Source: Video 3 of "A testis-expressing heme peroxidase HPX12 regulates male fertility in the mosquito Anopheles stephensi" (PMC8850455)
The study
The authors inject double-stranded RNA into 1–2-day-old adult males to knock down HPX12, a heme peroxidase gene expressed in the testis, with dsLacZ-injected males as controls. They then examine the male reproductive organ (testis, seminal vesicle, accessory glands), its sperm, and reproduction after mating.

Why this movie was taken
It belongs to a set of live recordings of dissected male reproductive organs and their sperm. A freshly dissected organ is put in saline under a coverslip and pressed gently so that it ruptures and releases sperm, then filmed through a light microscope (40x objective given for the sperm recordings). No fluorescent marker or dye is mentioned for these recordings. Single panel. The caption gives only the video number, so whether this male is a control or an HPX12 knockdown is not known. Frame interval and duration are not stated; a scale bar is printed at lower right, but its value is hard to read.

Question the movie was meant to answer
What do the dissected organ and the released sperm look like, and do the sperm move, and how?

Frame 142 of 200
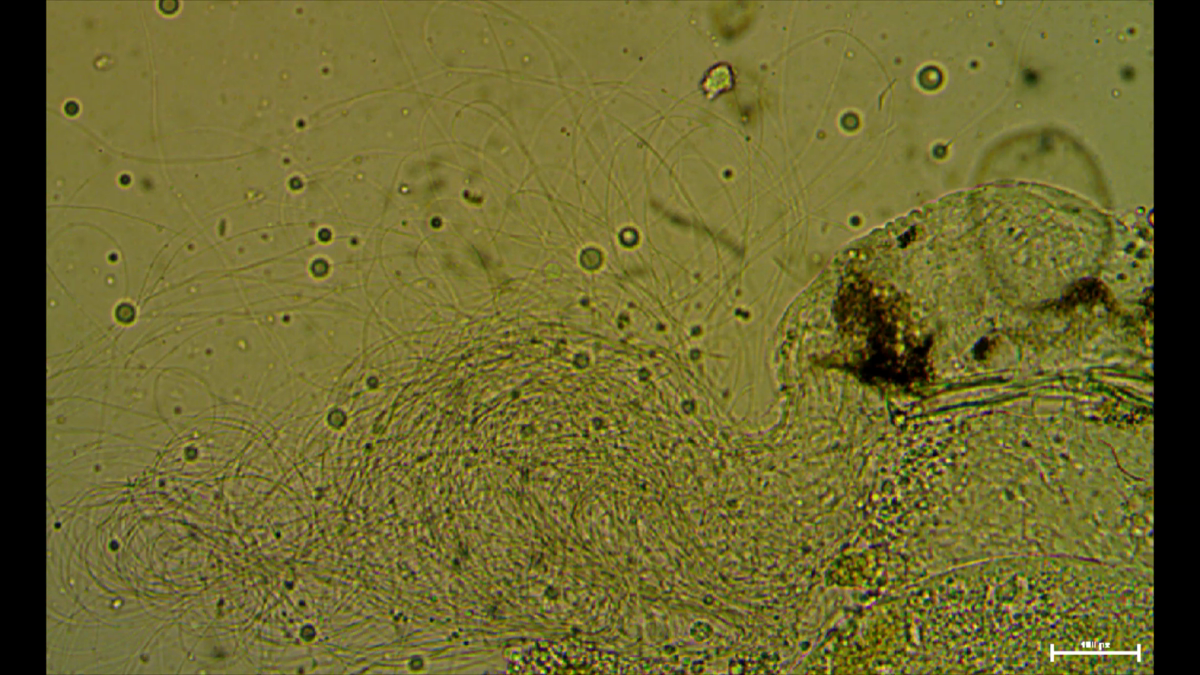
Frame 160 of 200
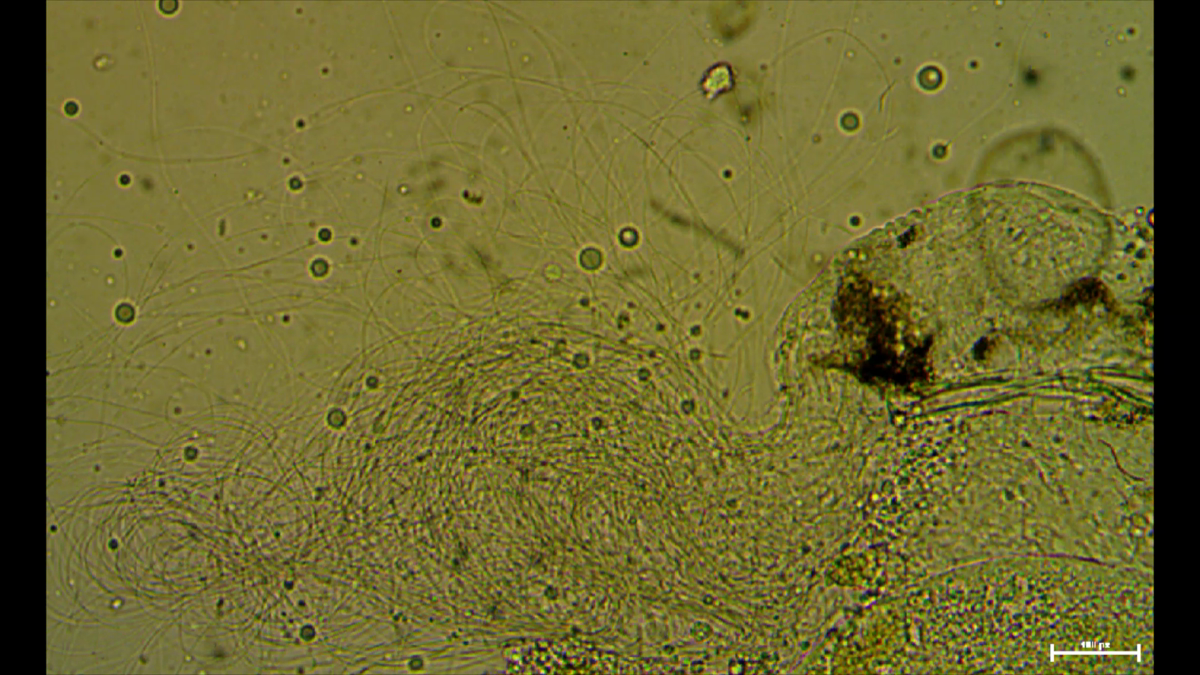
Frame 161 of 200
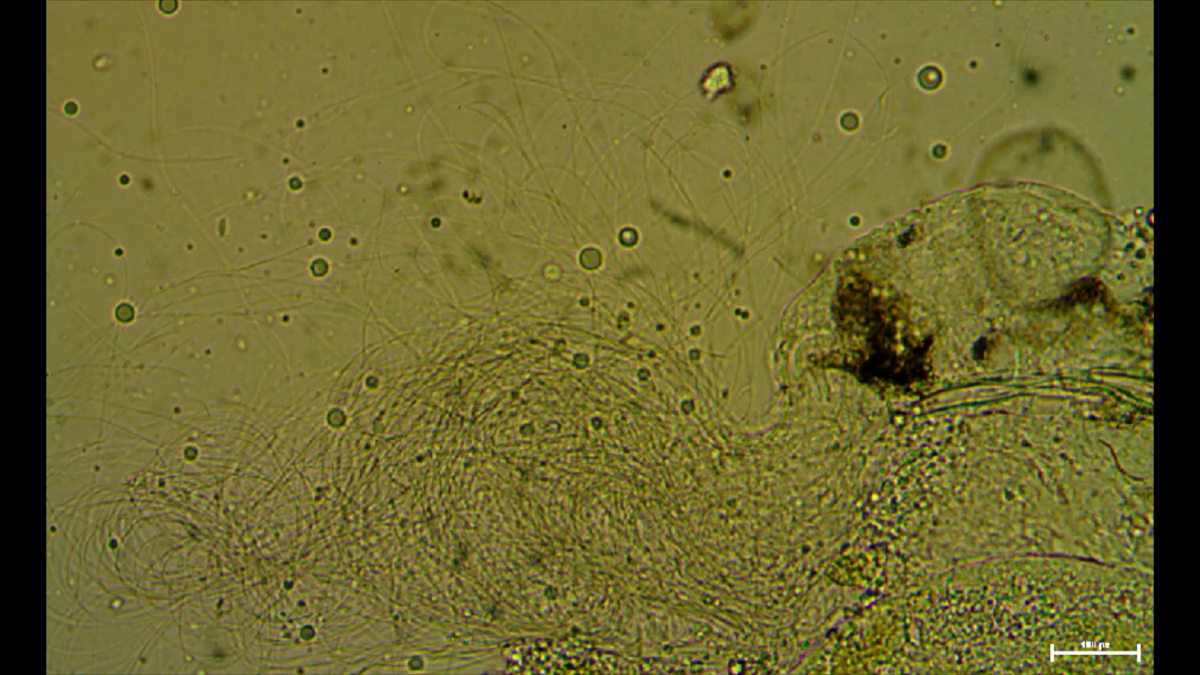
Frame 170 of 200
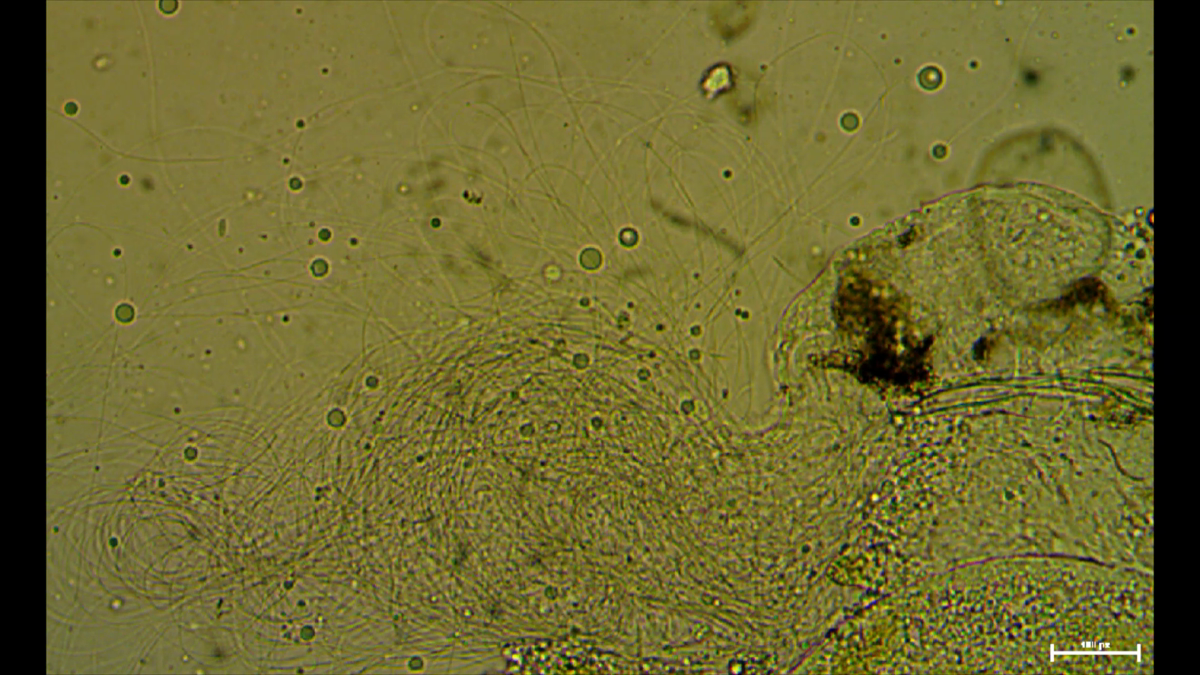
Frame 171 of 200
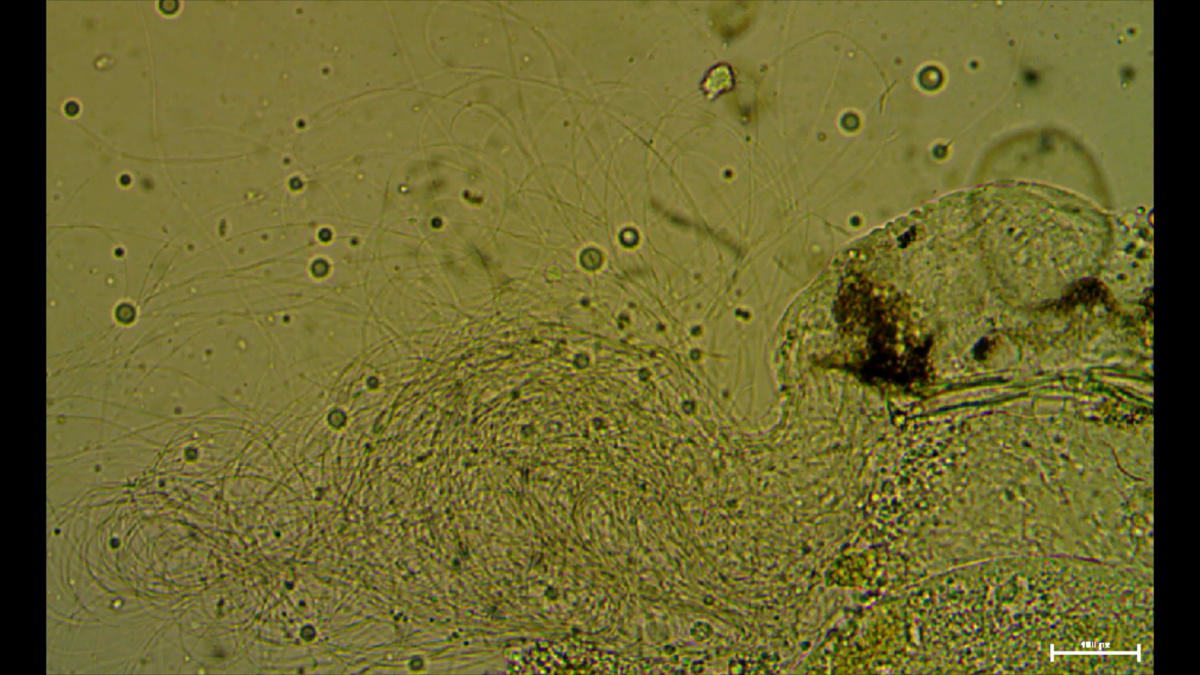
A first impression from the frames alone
One sperm beats faster while its free loop is drawn into the mass and disappears. The notes record a steady beat of about one cycle per 15 frames up to about frame 135. It then rises to about one per 6 frames while the loop narrows by about a quarter and its apex sinks. The loop is gone by frame 165 and does not return when focus is restored at frame 171, while the enclosed droplet stays put. A tethered flagellum that shortens its own free length would look like this: a shorter free stretch can beat faster, and the bends may drive the tail along its own contour through the tangle (inference). Other readings are a switch in beat mode, activation by a local chemical, or a neighbour reeling it in. The rise in rate coinciding with withdrawal is the most specific dynamic event in the movie, and the background does not predict it.

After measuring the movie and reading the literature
A sperm loop grows, quickens, then is withdrawn
In one recording, one looped sperm tail first lengthened, then began swaying about twice as fast while at its longest, and within about 20 frames was drawn back into the sperm tangle, so shortening did not start the faster beat; what did start it is unknown.

Mosquito sperm are long threads that emerge as a tangle when the organ is ruptured. At the edge of this tangle one tail forms a free loop around a stationary droplet. The first reader saw it beat faster as it was drawn in, and proposed that a shorter free stretch beats faster.

The event is real, but it is one loop in one movie. The limbs swing with a period of about 14 frames until frame 108-110 (mean 14.25, scatter 7%). At 141-158 peaks are 5-6 frames apart in both limbs. A map of the 6-frame rhythm is brightest on the loop, weaker on threads touching it, and nearly absent here before and after. The loop sinks and shrinks in good focus, a last small arc is seen at 161-163, and it is absent after refocusing although the thread above it and the droplet return. Particle jitter does not rise, so playback did not speed up. About a third of the frames are near-duplicates, so each of the three or four fast cycles has only about four real images.

The order of events does not fit the proposed cause. Between about 112 and 141 the loop lengthened, from roughly 108 to 124-128 px of visible contour. The regular beat stalled at 108-132. Shorter intervals then began (9 frames, then 6) with the loop at its longest. Net shortening followed only after about 142, ending near 80 px at 160. Shortening therefore did not start the quickening.

What did is open. I first suspected a rearrangement of neighbouring threads, because the two largest single-frame steps around the loop fall at 140-143. A direct test weakened this. The lasting change there ranks only 33-36 of 91 frames, an equal step at 95-96 had no effect, and earlier strokes of the loop also coincide with raised steps. The steps may simply be neighbours pushed by the loop. The limbs had already changed from lagged to in-step motion at about 112, which slightly favours a change in the flagellum's own beat. Passive reeling by a neighbour remains possible. Neither sperm end is visible, so sliding along the contour is not shown.

The paper gives mean velocities and general waveforms; I found no such event in the text read, Fig 3 or the supplement. Waveform switching and backward swimming are known in Culex; tail-first swimming and beat-rate rise in Drosophila. A Drosophila study excluded entangled tails from beat counts. None of four other movies has a comparable loop. Treatment, physical scale and frame interval are unknown. The finding is a single case of modest interest, whose firm result is the corrected order: growth, stall, quickening, withdrawal.

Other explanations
(a) Contacts holding the loop rearranged, altering beat and releasing the thread: about 30%. For: two largest single-frame local steps at 140-143, visible shift or flip of a nearby thread. Against: the lasting change is ordinary, steps accompany earlier strokes too, equal step at 95-96 without effect, so the steps may be an effect of the loop's stroke.
(b) A neighbour shakes and reels in a passive loop: about 18%. For: limbs in step, contacting threads move with it. Against: oscillation largest on the loop.
(c) Shorter free length makes the tail beat faster (the reader's reading): about 4% as the trigger, 0 of 2 of the first quickened intervals follow net shortening. It could contribute to the last 5-frame interval.
(d) Aliasing, focus or overlap: about 5%. Playback change is excluded by jitter; focus is steady until about 158; the overlapping arc confuses the apex only. Aliasing is not formally excluded since the frame interval is unknown, but 7% scatter at the apparent rate would need under 1% scatter at a true rate near one per image, implausible for a live tail (inference).
(e) Local chemical activation: about 3%, not testable; nearby threads show no 6-frame rhythm at 173-200.

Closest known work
Nearest: PMC9934393 (Culex pipiens sperm proteome; opened at matching passages) recounts from earlier work several waveforms, including a double wave, backward swimming, and kinase-controlled waveform switching in Culex sperm. Same: a mosquito flagellum changing its beat. Differs: no entangled loop, no withdrawal. What remains new is only the timed order in one loop: growth, stall, quickening, withdrawal.
PMC3098850 (Drosophila; opened): tail-first swimming and higher beat frequency in sperm from the uterus. Differs: populations from two organs, not one event.
PMC10786823 (Drosophila WDY; opened): tail-beat kymographs, about 12 Hz in the fastest controls; excludes entangled tails.
PMC5908526 (simulated sperm suspensions; abstract only).
PMC8850455: source paper, opened at matching passages.
Not seen: the original Culex waveform papers, which the searches did not return.

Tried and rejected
- Contact rearrangement as the main explanation: I first favoured it on the single-frame steps of a check. The lasting-change test came out against it, so it is now a rival.
- Playback-rate change: rejected by particle step size.
- Focus loss as the cause of disappearance: rejected.
- First limb tracker and left-limb rows near 390-394 jumped to other threads after about 138; conclusions use a check. Contour tracing fails after 160 (a check overlay), so 161-163 rest on viewing. Contour length covers only the visible arc above fixed angles and is partly confused by a crossing arc thread.
- The 'narrows by a quarter' claim: horizontal width was not a reliable measure after about 140, because the trackers disagree. Contour falls by about a third, 124-128 to 80 px.
- Physical speeds or frequencies: not possible; the bar label seems to read '100 px' and no frame interval is given.
- A comparable loop in four other movies: none found.

